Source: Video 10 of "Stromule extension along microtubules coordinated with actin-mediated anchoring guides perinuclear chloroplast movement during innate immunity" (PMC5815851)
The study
The authors use live confocal imaging of Nicotiana benthamiana leaf epidermis to study stromules, thin stroma-filled tubes that extend from chloroplasts, and how they and chloroplasts relate to microtubules and actin filaments, at rest and in immune responses.

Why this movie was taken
It compares chloroplast and stromule activity under cytoskeleton inhibitors. Plants are transgenic for NRIP1-CFP (called NRIP1-Cerulean in the text), which marks chloroplast stroma and stromules (cyan); chlorophyll autofluorescence is also shown (it appears red to greyish here; the caption gives no colour). Three panels, labelled: left DMSO (vehicle control), centre ORY (oryzalin, microtubule inhibitor, 1 µM), right CTD (cytochalasin D, actin inhibitor; caption says 1 µM, but the text and methods give 10 µM for the 1 h treatment). Leaves were probably treated for about 1 h before imaging. Images every 10 s, printed clock 0 to 350 s. Scale bars 10 µm.

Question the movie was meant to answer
How do the positions and shapes of chloroplasts and stromules behave over time in each of the three treatments?

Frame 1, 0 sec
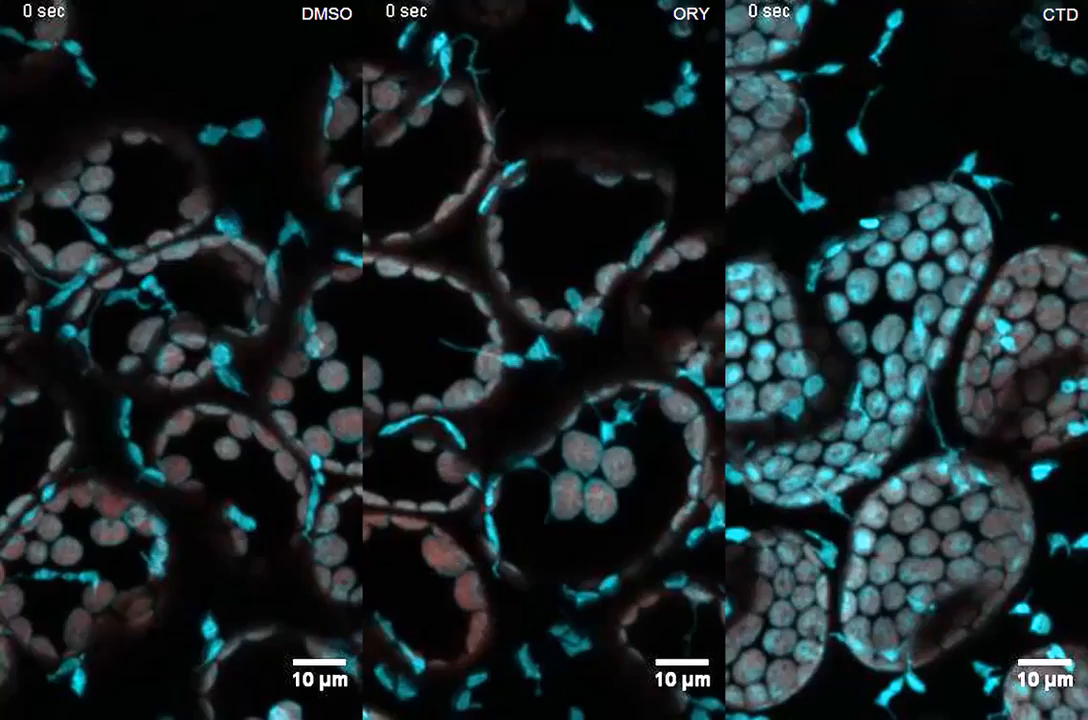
Chloroplasts in this leaf sit in a cytoplasm squeezed thin between a large vacuole and the cell wall, and some extend stromules, tubes of envelope membrane filled with stroma. NRIP1-CFP fills the stroma, so it reports body and tubule shape. Two populations are visible: small, irregular plastids with strong stromal signal and little chlorophyll, probably epidermal, and larger, rounder, chlorophyll-rich ones lining rounded cells, probably mesophyll beneath.

Other work shows that plant organelles travel mainly on actin with myosin motors, and that actin also anchors chloroplasts, while microtubules have been implicated in stromule extension. Oryzalin blocks tubulin polymerisation and cytochalasin D blocks actin polymerisation, so the comparison asks which filament system extends stromules and which holds or moves the plastid body.

After probably an hour of treatment, stromules exist in all three leaves: thin links, short projections and a few tubules in DMSO, a long straight tubule and an arched, branched one under oryzalin, and long tubules from tapered bodies under cytochalasin D. Neither drug has therefore eliminated them, though a still image cannot separate new growth from persistence. The densely packed mesophyll chloroplasts under cytochalasin D lie face-on, which probably reflects the optical plane through the cell cortex rather than the drug. Movement cannot yet be judged.

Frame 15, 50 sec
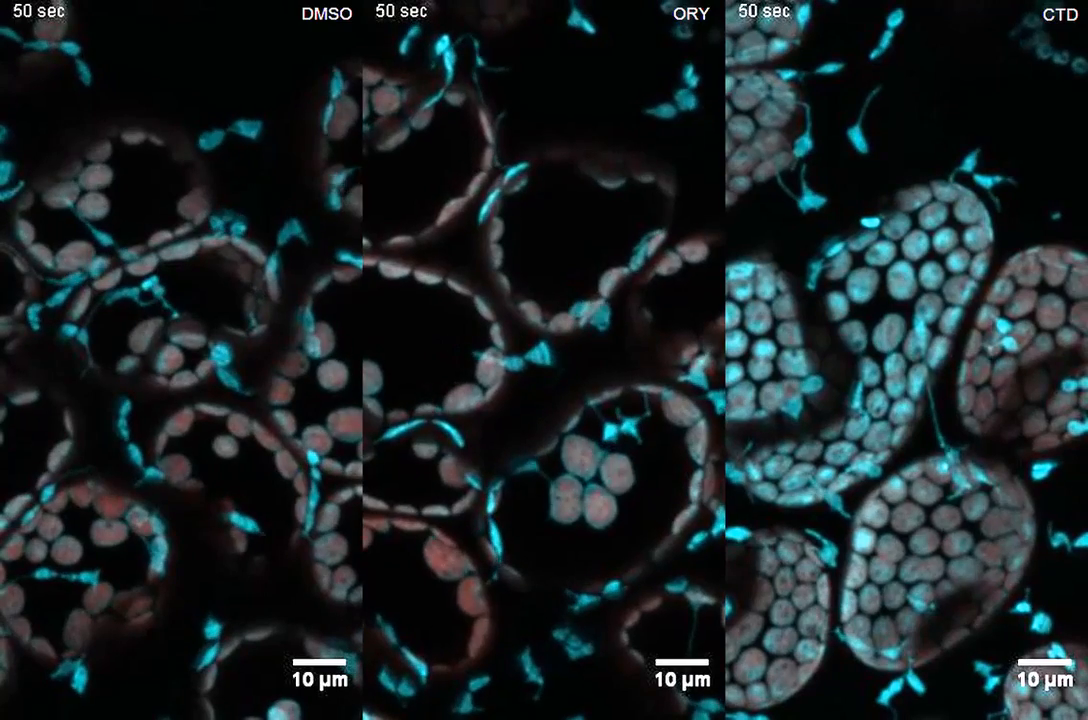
Under oryzalin, one stromule withdraws into its plastid while another extends. The long tubule reaching over the mesophyll cell shortens steadily from its tip, losing about 6 µm in 50 s, while the body at its base hardly moves. Membrane tension probably pulls the tube back once nothing holds it extended, which fits a loss of microtubule support. Still, stromules retract in untreated cells too, and tilting out of focus could mimic part of the shortening. Over the same time the arched stromule keeps its arch, and its side branch grows from about 3.5 to 5.5 µm, so the drug has not stopped extension. The star-shaped plastids beside the four mesophyll chloroplasts shift and reshape while thin tubules still tie them to the cell edge, so these bodies remain mobile, perhaps through intact actin.

DMSO plastids mostly reshape in place with little travel, and one tangled projection straightens into a taut tubule.

Under cytochalasin D, bodies barely move, consistent with loss of actin-driven movement. Most long tubules persist, but not all are still: a stromule hanging beside the tip of a mesophyll cell shortens by over 1 µm while a second one on the same plastid lengthens slightly. Stromules there stay extended without normal actin turnover, and some still remodel slowly.

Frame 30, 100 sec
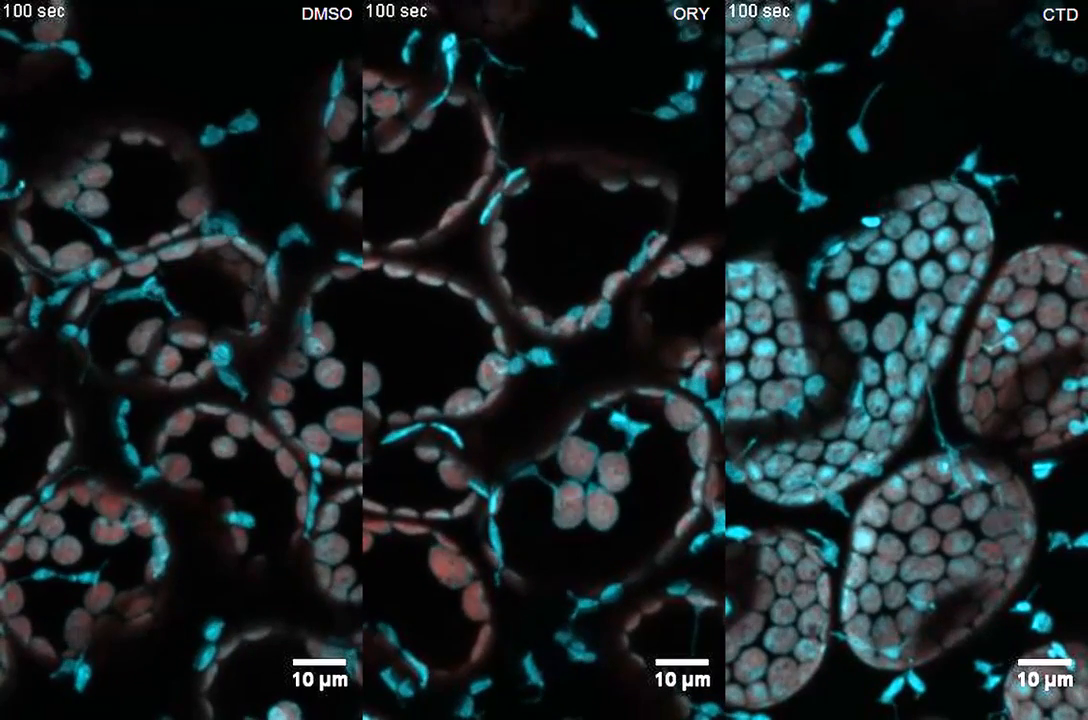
Under oryzalin, several stromules keep withdrawing, though not all. The long tubule is now reduced to a small curl over a mesophyll chloroplast. One tubule tying the star-shaped pair to the cell edge, still about 5 µm long at 50 s, is drawn in to a short point by about 90 to 100 s, as the two bodies close up. Without microtubule support, membrane tension would probably draw such tubules in. Yet the stromule running to the four chloroplasts persists, and the branched one lengthens its side arm further while its branch point slides 2 to 3 µm outward. Retraction is therefore selective: actin or contact with a neighbour may hold or pull some tubules, and focal drift could hide others.

In DMSO, both directions of change also occur. An elongated plastid becomes compact, while a plastid in a beaded chain sends out a new stromule about 3 µm long, so neither shortening nor growth alone identifies a drug effect.

Under cytochalasin D, bodies remain almost fixed, strengthening the case that their movement needs dynamic actin. Thin stromules are less inert: beside the tubule spanning two mesophyll cells, a side projection that was barely 1 µm at the start is now over 3 µm long, and another free stromule lengthens by 1 µm or so.

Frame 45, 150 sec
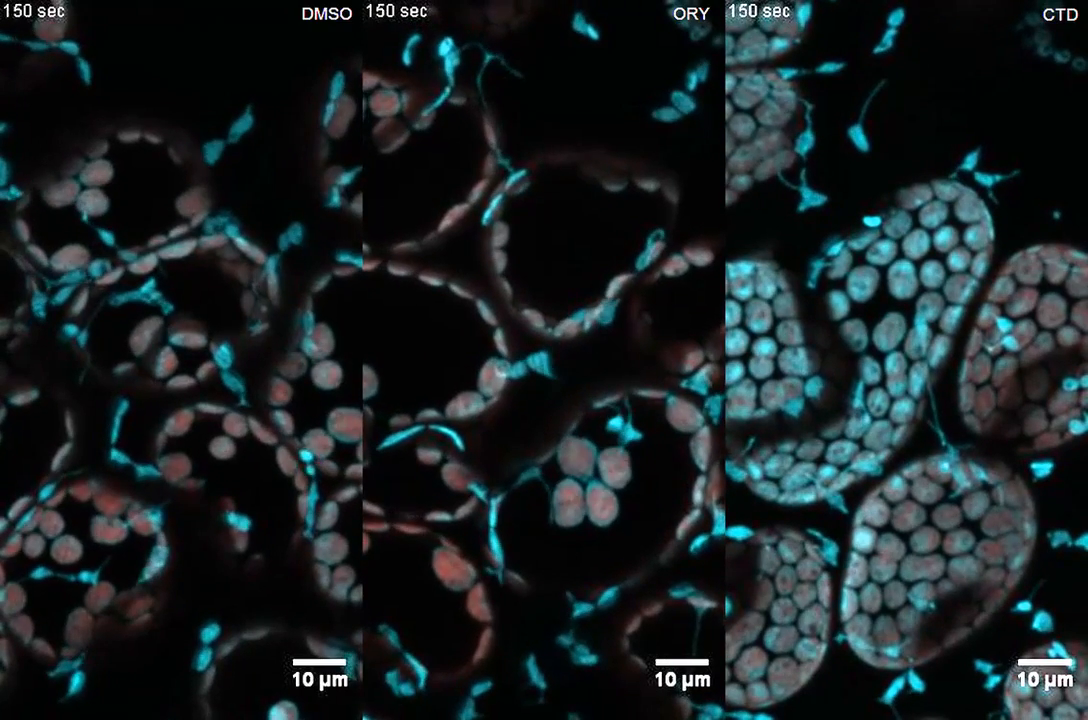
Under oryzalin, stromules are extending again as well as withdrawing. The paired plastid beside the four mesophyll chloroplasts had a spur of under 2 µm at 100 s, and this has grown into a tubule of about 5 µm that reaches the cell edge. Part of that length comes from the tip advancing and part from the body settling back. The stromule reaching the four chloroplasts lengthens and bends along the flank of one, and the branched stromule near the top keeps all its arms. Elsewhere, a plastid cluster loses its projection and its bodies round up. Withdrawal was thus one phase of a two-way process, and retraction alone cannot be attributed to microtubule loss. Actin and myosin could pull these tubules out, although residual microtubules or focal shifts remain possible.

In DMSO, plastids also reshape and reorient: a chain of bodies opens into a slender bent form, a linked pair swings into a more elongated arrangement, and the stromule on the beaded chain reaches about 4 µm.

Under cytochalasin D, bodies still hold their places, but a free stromule continues to lengthen, to about 4.5 µm, and the side projection beside the long spanning tubule keeps its length. Dynamic actin therefore seems to be needed for moving bodies more than for extending stromules, and microtubules could be what these tubules grow along.

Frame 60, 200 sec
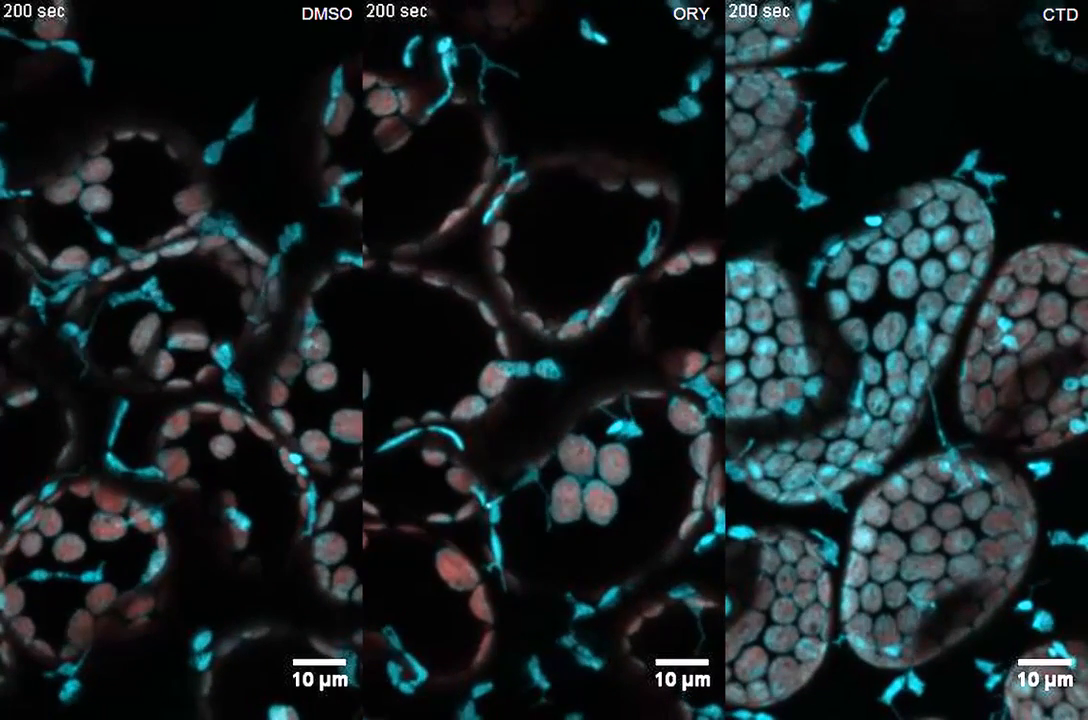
Under oryzalin, plastids hold and reshape stromules rather than simply losing them. The plastid beside the four mesophyll chloroplasts keeps its thin tubule hanging along the flank of one of them, and the star-shaped plastid flattens while two fine tubules bridge from it to separate points on the cell edge. The branched stromule near the top keeps its Y shape. Bodies move too: a plastid with a ring-shaped end, over the large mesophyll cell, separates from its neighbouring chloroplast and shifts 2 to 3 µm along the cell margin, and a nearby epidermal cluster becomes compact. Actin and myosin probably supply these forces, with attachments at tips and branch points setting the tubules' shapes.

In DMSO, mesophyll chloroplasts also turn, two of them becoming more edge-on, while a linked plastid pair grows longer and more pointed. The stromule on the beaded chain has shortened to about 2 µm, so a stromule grows and withdraws within two minutes or so in the control.

Under cytochalasin D, bodies and the longest tubules stay nearly fixed, including the long free tubule and the one between mesophyll cells. Smaller stromules change shape: one on the plastid beside a mesophyll cell tip withdraws by about 3 µm, and the lengthening free stromule has bent sharply and begun to fork. Remodelling is slowed and local rather than arrested.

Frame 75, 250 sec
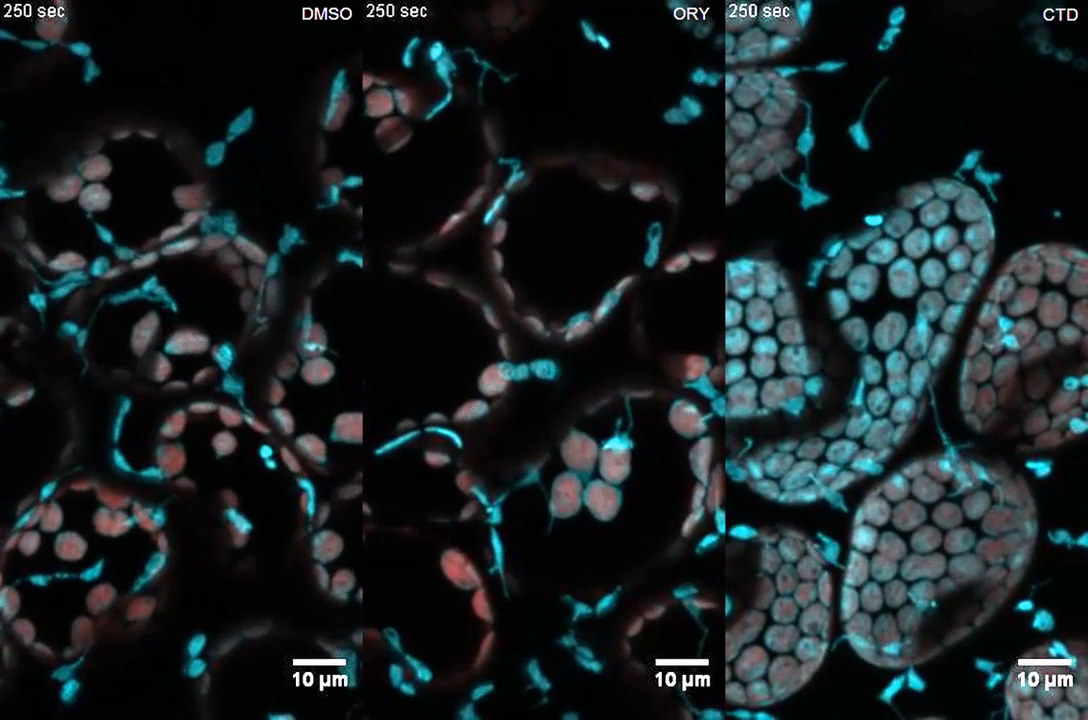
Under oryzalin, a plastid body now travels while a stromule stays attached behind it. The star-shaped plastid at the edge of the four mesophyll chloroplasts moves about 3 µm inward until it overlies one of them, mostly in the last 20 s or so. Two tubules had tied it to the cell edge, and they behave differently. One lets go between about 230 and 240 s and collapses to a short stub on the body. The other keeps its end at the cell edge and lengthens from about 5 to nearly 8 µm as the body leaves. The far end of that one is therefore probably anchored, and the tubule is drawn out by body movement rather than tip growth. Actin and myosin could pull the body, and actin or a membrane contact could hold the tip.

In DMSO, a compact pair of plastids leaves the cell margin and moves about 5 µm inward, with its fastest step near 230 to 240 s, perhaps along a cytoplasmic strand. A mesophyll chloroplast that was edge-on looks face-on again, so either its tilt reverses or the focal plane has moved through it.

Under cytochalasin D, bodies remain essentially fixed, so comparable travel is seen only where actin was left untreated. Two neighbouring plastids there are now bridged by thin stromules, which had been apart at the start.

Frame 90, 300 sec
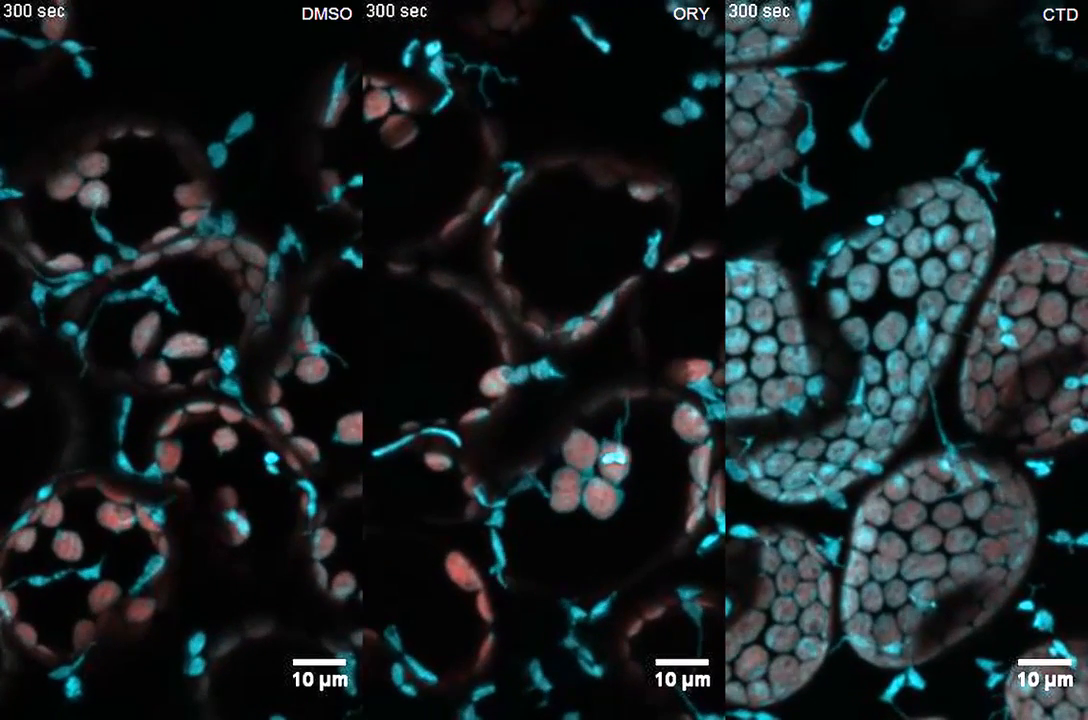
Under oryzalin, one plastid stretches its stromule further while a neighbour loses one. The former star-shaped plastid moves another 2 to 3 µm across the mesophyll chloroplast and becomes compact, yet its tubule still reaches the cell edge. This strengthens the idea of an anchored tip drawn out by body movement. On the opposite side of the four chloroplasts, the stromule hanging along one flank withdraws by several µm, mostly from about 270 to 290 s. Its long persistence followed by quick loss fits release of an attachment and recoil under membrane tension, although a focal shift could contribute. In other work, a stromule sprang back when its contact with the ER broke [PMC10726010]. The branched stromule near the top remains extended and becomes more kinked, so release is local.

In DMSO, the thin stromule of a plastid beside a mesophyll chloroplast, which first showed at about 220 s, doubles to about 5 µm, and from about 270 s the body begins to slide out after it. The tubule leads and the body follows.

Under cytochalasin D, bodies still hold their positions. The forked stromule spreads a second arm, and the bridge between two neighbouring plastids comes apart, so stromules still change while their bodies do not travel. Dynamic actin therefore probably drives body movement, directly or through movement of the surrounding cytoplasm, while slow stromule remodelling can proceed without it.

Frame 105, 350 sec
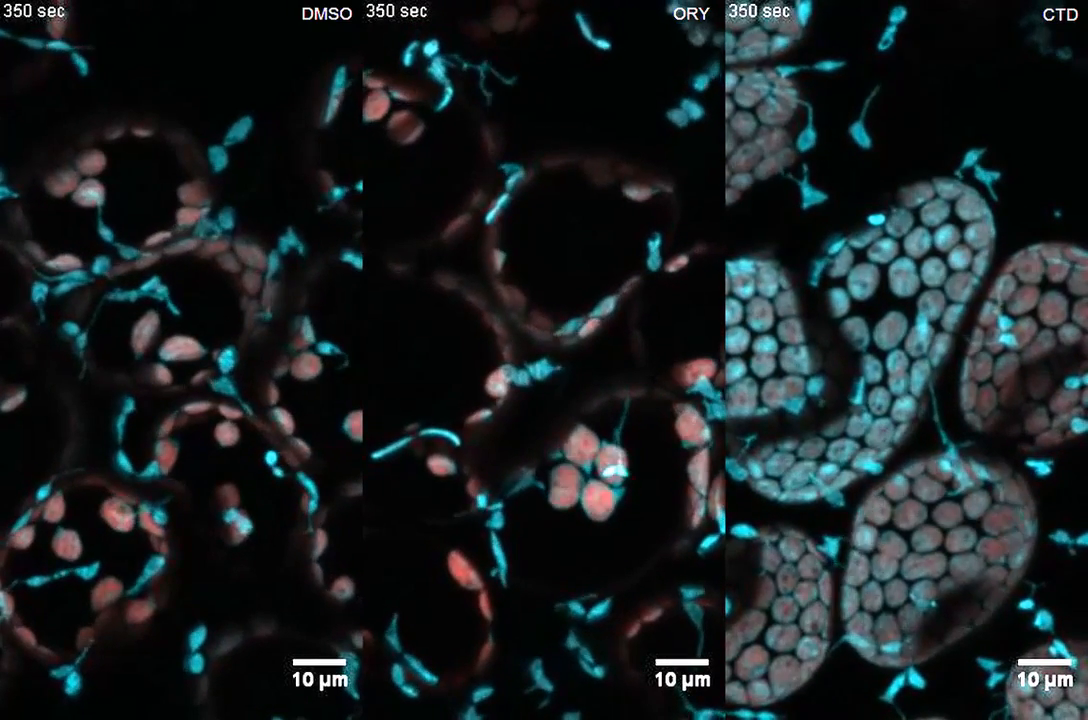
In DMSO, a plastid body now moves in the direction of its own stromule. The plastid that had sent a thin tubule away from a mesophyll chloroplast shifts roughly 2 µm further along that line and clears the chloroplast. The tubule does not simply shorten ahead of it: its free part bends round and ends as a hook a little over 3 µm long. An anchored tip could have guided the body at first, or the body and tubule could have been pulled along the same actin track, and the bending suggests that the tubule later went slack. The compact pair that left the cell margin stays put, so its travel was a burst.

Under oryzalin, the former star-shaped plastid moves perhaps 2 µm further across its mesophyll chloroplast with its tubule still fixed at the cell edge. An epidermal plastid sends out a new stromule about 3 µm long from a tapering end, so extension continues late under this drug. Near the cell margin, another plastid becomes compact and shows a fine projection by the last frame, though a focal shift could have revealed it.

Under cytochalasin D, bodies remain fixed through 350 s, while the long stromules persist and the forked one keeps its arms. The movie therefore supports actin as the main source of plastid movement here, but stromule extension does not need it. It does not exclude microtubules, because oryzalin's effectiveness cannot be seen and each treatment is one field.

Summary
Chloroplast bodies and stromules behave as mechanically linked parts of one organelle, pulled, held and released within a thin layer of cytoplasm. In DMSO, NRIP1-CFP shows plastids reshaping and turning throughout. One stromule grows to over 4 µm and shortens again between about 60 and 200 s. A compact pair travels about 5 µm between 200 and 250 s. Another stromule appears at about 220 s, reaches 5 µm by 300 s, and its plastid body follows it from about 270 s on.

Under oryzalin, a long tubule is withdrawn between 0 and 100 s, yet a branch on another stromule is growing at the same time, and other stromules extend by 150 s and again after 300 s. From 200 to 350 s, a plastid crosses a mesophyll chloroplast. One of its two ties to the cell edge lets go at about 230 to 240 s, while the other holds and stretches to roughly 12 µm.

Under cytochalasin D, bodies hold position for 350 s and the longest stromules persist. Smaller stromules still change: one side projection grows from about 1 to over 3 µm in 100 s, another lengthens to about 4.5 µm and forks, and two others shorten. Body movement therefore probably depends on dynamic actin, with myosin the likely motor. Stromule extension continues slowly without it, perhaps along microtubules, which other work implicates in stromule extension in this species [PMC11094753].

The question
The movie answers this partly. In DMSO and under oryzalin, plastids move and stromules extend, bend and retract (compare 0, 100, 200 and 350 s). Under cytochalasin D, bodies stay nearly fixed, which is the clearest result: after allowing for drift, trackable bodies end a median of about 0.4 µm from their start, against 1.1 µm in DMSO and 2.0 µm under oryzalin. Their stromules are slowed but not frozen. The role of microtubules stays open here: oryzalin-treated stromules retract but also extend, both also occur in DMSO, and tubulin is not shown. Elsewhere in this study 300 µM oryzalin strips out most labelled microtubules and stromules are lost within about 20 min, so at 1 µM many may remain. Each treatment is one field, without the authors' counts or lengths. The DMSO and oryzalin fields drift in focus, as mesophyll outlines fade, and the oryzalin field slides by about 2.5 µm, so some apparent remodelling may be optical. The sustained travel of individual plastids relative to their neighbours is harder to explain that way.

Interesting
1. Under oryzalin, the travelling plastid loses one tie to the cell edge at about 230 to 240 s, while its other tubule lengthens with its far end still at that edge (200 to 350 s). An anchored tip could let body movement make a longer stromule. I am fairly confident of the stretching and of the release, less so of the anchor. Z-stacks with actin and ER markers, plus laser cutting of the tubule to look for recoil, would test it.

2. Under cytochalasin D, stromules extend, fork and retract while their bodies stay put, so tubule growth and body movement seem to use different machinery. In tobacco hypocotyl, actin inhibitors left fewer, shorter and often looped stromules [PMC5498514], unlike the long ones here. In another movie of this study, after cytochalasin D had fragmented the actin, stromules re-extended along microtubules and chloroplasts moved over tens of minutes, so bodies may only look fixed on this shorter scale. Stabilised residual filaments remain possible. Combining both drugs, with labelled actin and microtubules, would separate these possibilities.

3. Under oryzalin, a plastid over the large mesophyll cell carries a narrow ring of stroma around an unlabelled centre from about 60 to 260 s, which closes up by 270 s. It may enclose cytoplasm or another organelle, or bend back on itself. My confidence in the cause is low. Three-dimensional imaging with envelope, mitochondrial and peroxisomal markers, including untreated leaves, would distinguish these.

